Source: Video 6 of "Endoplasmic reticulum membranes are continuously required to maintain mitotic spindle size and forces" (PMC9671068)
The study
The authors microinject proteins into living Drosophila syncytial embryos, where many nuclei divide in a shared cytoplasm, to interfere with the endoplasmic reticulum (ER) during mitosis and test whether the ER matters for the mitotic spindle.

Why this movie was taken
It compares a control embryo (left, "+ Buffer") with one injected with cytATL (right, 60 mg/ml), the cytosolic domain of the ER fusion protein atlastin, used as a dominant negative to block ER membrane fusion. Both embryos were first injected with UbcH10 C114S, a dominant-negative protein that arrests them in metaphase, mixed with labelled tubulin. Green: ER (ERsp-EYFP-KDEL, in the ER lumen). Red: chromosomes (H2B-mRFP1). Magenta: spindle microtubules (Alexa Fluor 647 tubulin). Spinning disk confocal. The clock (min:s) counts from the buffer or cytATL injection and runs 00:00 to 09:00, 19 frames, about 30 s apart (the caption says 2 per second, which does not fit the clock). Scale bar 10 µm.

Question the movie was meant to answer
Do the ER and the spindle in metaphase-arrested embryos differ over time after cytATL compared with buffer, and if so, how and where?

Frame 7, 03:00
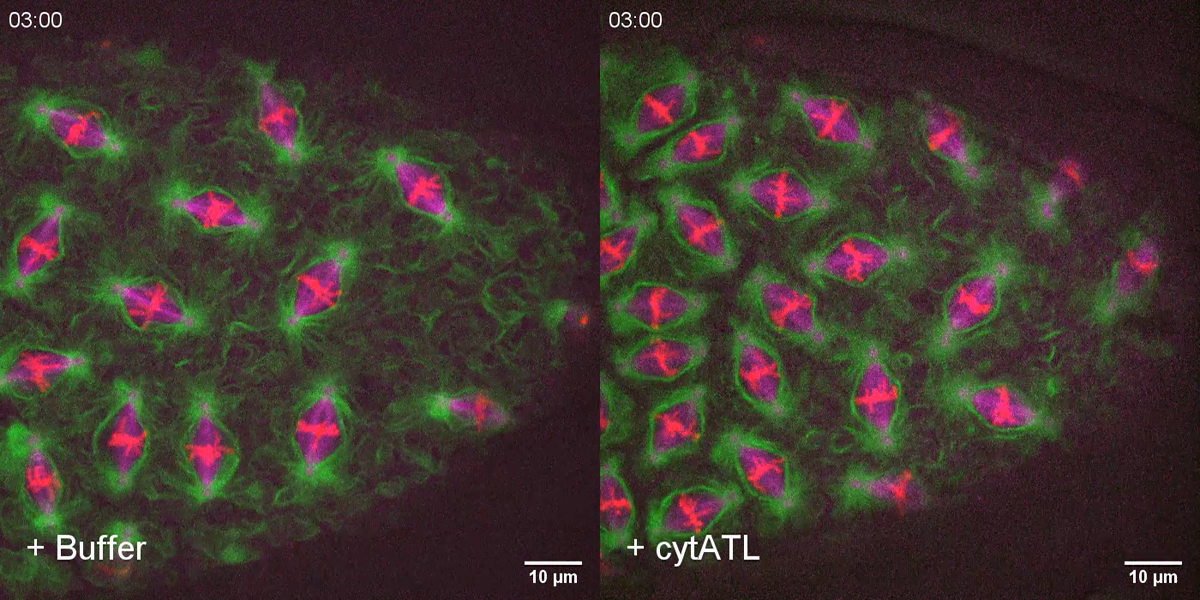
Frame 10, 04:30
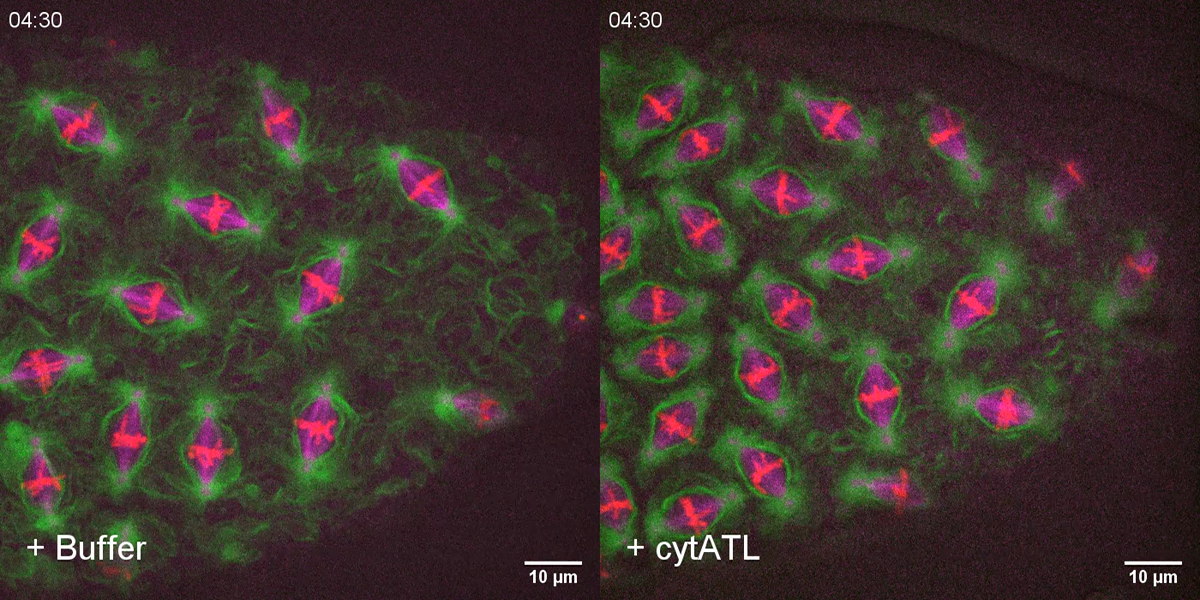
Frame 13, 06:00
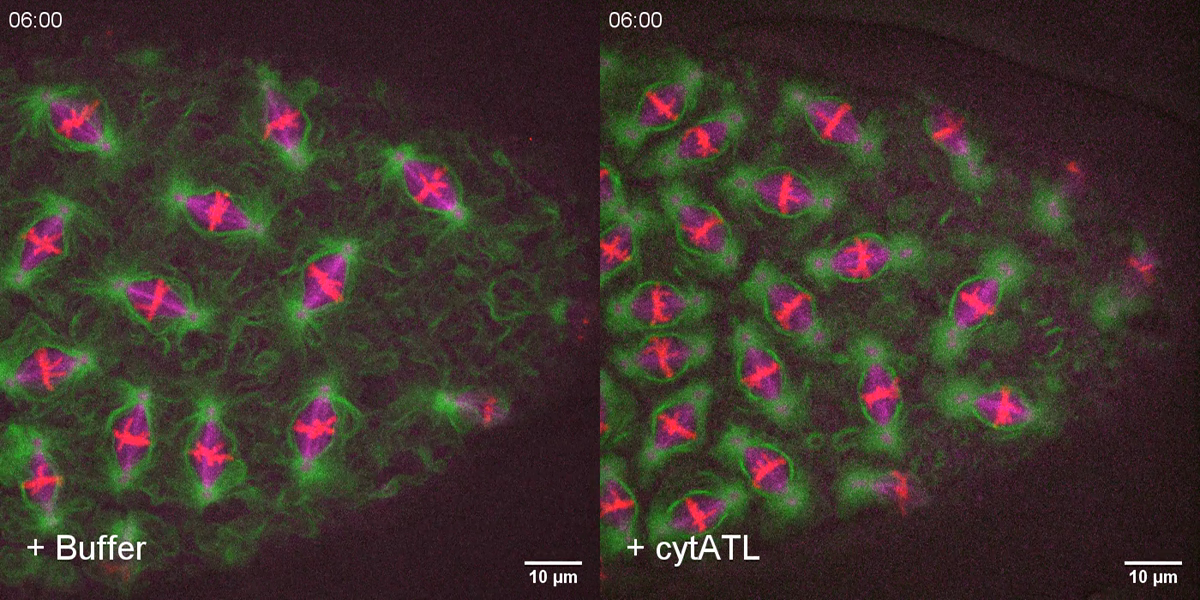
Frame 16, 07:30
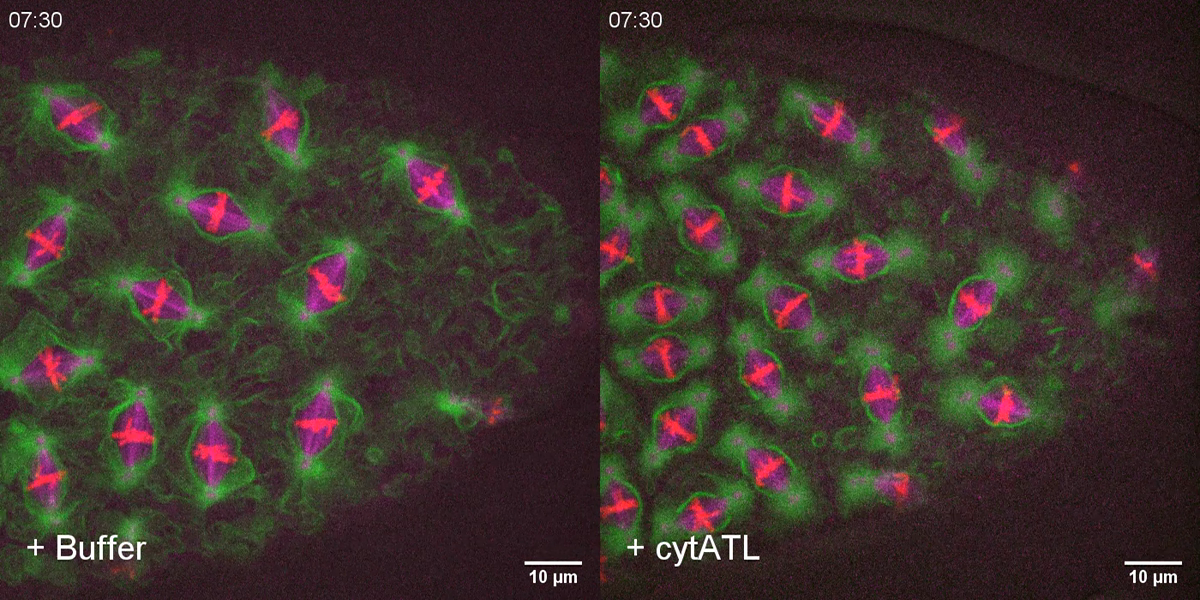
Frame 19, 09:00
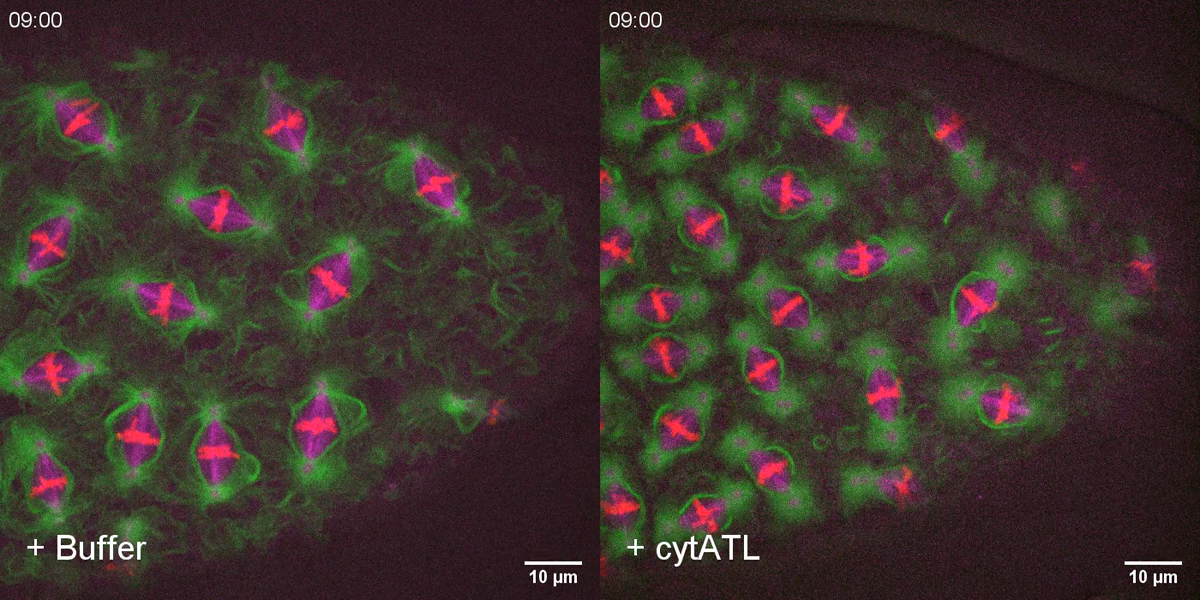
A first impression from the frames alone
The spindle body shrinks while centrosomes stay at a fixed spacing, so two normally coupled lengths separate during arrest. The frames show tubulin bodies becoming shorter and blunter from about 05:00, while centrosomal spots stay in the polar ER clouds at nearly the same separation (about 14-15 µm in the notes). If cortical or astral pull had failed, the spots should move inward. If the spindle were only compressed, it might carry its poles with it. Inference: the polar ER cloud, or the asters inside it, may hold the centrosome in place independently of the spindle, while the spindle end loses microtubules or its link to the centrosome. Either the link has failed or spindle size is being set inside the envelope. The ER change comes first, but a direct effect of cytATL on microtubules is not excluded.

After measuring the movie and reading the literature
Shrinking spindles partly leave their centrosomes behind
When ER membrane fusion is blocked in metaphase-arrested fly embryos, all 15 measured spindles shortened by more than twice as much as their two centrosomes approached, so a gap opened at each end; the paper already reports that gap, and in another embryo the centrosomes clearly moved inward.

The claim has two parts: the spindle shortens away from its centrosomes, and the centrosomes keep a fixed spacing. The first holds in 15 of 15 measured cytATL spindles. The second holds only roughly in this embryo and fails in the other testable movies.

In Video 6 the cytATL body lost 2.26±0.13 µm and the gap at each end grew 0.95±0.08 µm, against 0.78 and 0.28 µm in buffer. Centrosome spacing changed by -0.32±0.11 µm, like buffer (-0.30±0.21). In all 15 the spacing loss was less than half the body loss. The ER-free lumen, a separate channel, shortened in 15 of 15 cytATL spindles and 2 of 8 buffer ones.

Several results go against a stronger reading. Spacing fell in 14 of 15 spindles during the fast phase, by 0.52 µm. In Video 8's single cytATL spindle it fell 2.1 µm while the body lost 4.2 µm. In Video 7 treated spindles have shorter spacing, 14.9 against 16.7 µm, unpaired. The cytATL embryo of Video 6 began with larger gaps and shorter bodies than the buffer embryo. A first length measure saw no difference, and a re-detection meant to test selection was unreliable. Per spindle, body loss does not track lumen loss significantly (p=0.09).

The paper reports shortening and 'detachment of the spindle pole MTOC', 0.4 against 1.2 µm, over ten embryos, with centrioles in the detached spots and a mutant that leaves length unchanged. It does not plot centrosome-to-centrosome distance. Its averages imply a modest fall (inference).

What is seen is a partial lag of centrosomes behind a shortening spindle. What holds them back is untested: polar ER, asters, cortex and drag all fit, and ER and spindle change too closely in time to order (p=0.17). Normal embryos already have a separate ER compartment at each pole joined by a neck, a plausible place for the gap.

The nearest work besides the source is Rab1 loss in the same embryos, which gives mini-spindles with excess polar ER, and mammalian spindles that keep k-fibre length after centrosomes disconnect. What is left as new is the unplotted time course of spacing, from one embryo per condition plus one spindle elsewhere. To settle it, track centrioles in 3D in several embryos, with R192Q as control, and ablate one polar ER cloud. I score it low: real, mostly in the paper, and its distinctive part does not repeat.

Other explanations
1) The body's tips lose microtubules and dim while the link persists (about 15%, may coexist): tubulin between body and spot falls in cytATL and also in buffer; against it as a pure display effect, the lumen in the ER channel shortens too.
2) Tilt or focus (about 5%): tilt should shorten spacing with the body, and 15/15 kept spindles show less than half of that. But selection required visible spots and there is no z-stack.
3) ER cloud holds the centrosome as main restraint (about 15%): the spots sit inside it; not tested, and V8 centrosomes move inward, with ER not imaged there.
4) The envelope sets spindle size: similar shortening, but ER does not significantly precede body (p=0.17) and the per-spindle correlation is not significant.
5) Direct cytATL effect on microtubules: against, the R192Q mutant does not shorten spindles and turnover and EB1 speed are unchanged. But R192Q spindles do lose some width (one asterisk), and the mutant's gap is not quantified.
6) Arrest time: buffer loses 0.78 µm of body and gains 0.28 µm of gap, a minority of the effect.
7) Embryo difference: one embryo per condition in V6, with a different starting gap and body; within-spindle changes reduce but do not remove this.

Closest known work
Nearest: PMC9671068 (source, opened): same experiment, same gap and shortening. Left as new: only the time course of centrosome spacing and its lag behind the body.
PMC10690056 (opened, passages): Rab1 loss in fly embryos gives polar ER build-up and mini-spindles; spindle length falls with ER area; no gap or spacing measurement in those passages.
PMC10348741 (opened, passages): dynein inhibition in mammalian cells disconnects centrosomes, which move freely, while k-fibre mean length is kept; different cause, no shortening.
PMC3154958 (opened, passages): Polo/PP2A-Tws reduction detaches centrosomes in fly syncytial embryos; genetic, mainly prophase and mitotic exit.
Abstract only: PMC13380966, PMC12393313 (worm centriculum, ER-derived membrane around centrosomes); PMC4802056 (CEP215-HSET links centrosomes to poles).

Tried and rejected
First length measure (40% of width-integrated tubulin) found no difference between embryos (body -1.69 cytATL, -2.21 buffer, p=0.58; valley depth p=0.47); rejected because the spot merges with the body in buffer, replaced by the edge-plus-spot fit checked on synthetic gaps.
Selection check: independent re-detection of spots in all tracked spindles found 12 of 18 cytATL (change -0.02±0.22 µm, 8 fell) and 9 of 13 buffer (+0.20±0.64). It is inconclusive: it picked body tips instead of spots (c7, c8) and scattered by up to 3 µm in buffer. So the dropped spindles remain untested, and the kept set favours in-plane poles.
Buffer auto-segmentation failed; seeds set by hand.
ER-before-body order: not significant.
V5: no tubulin. Mean blue signal falls about 8% in the cytATL panel, not in buffer; saturation negligible.

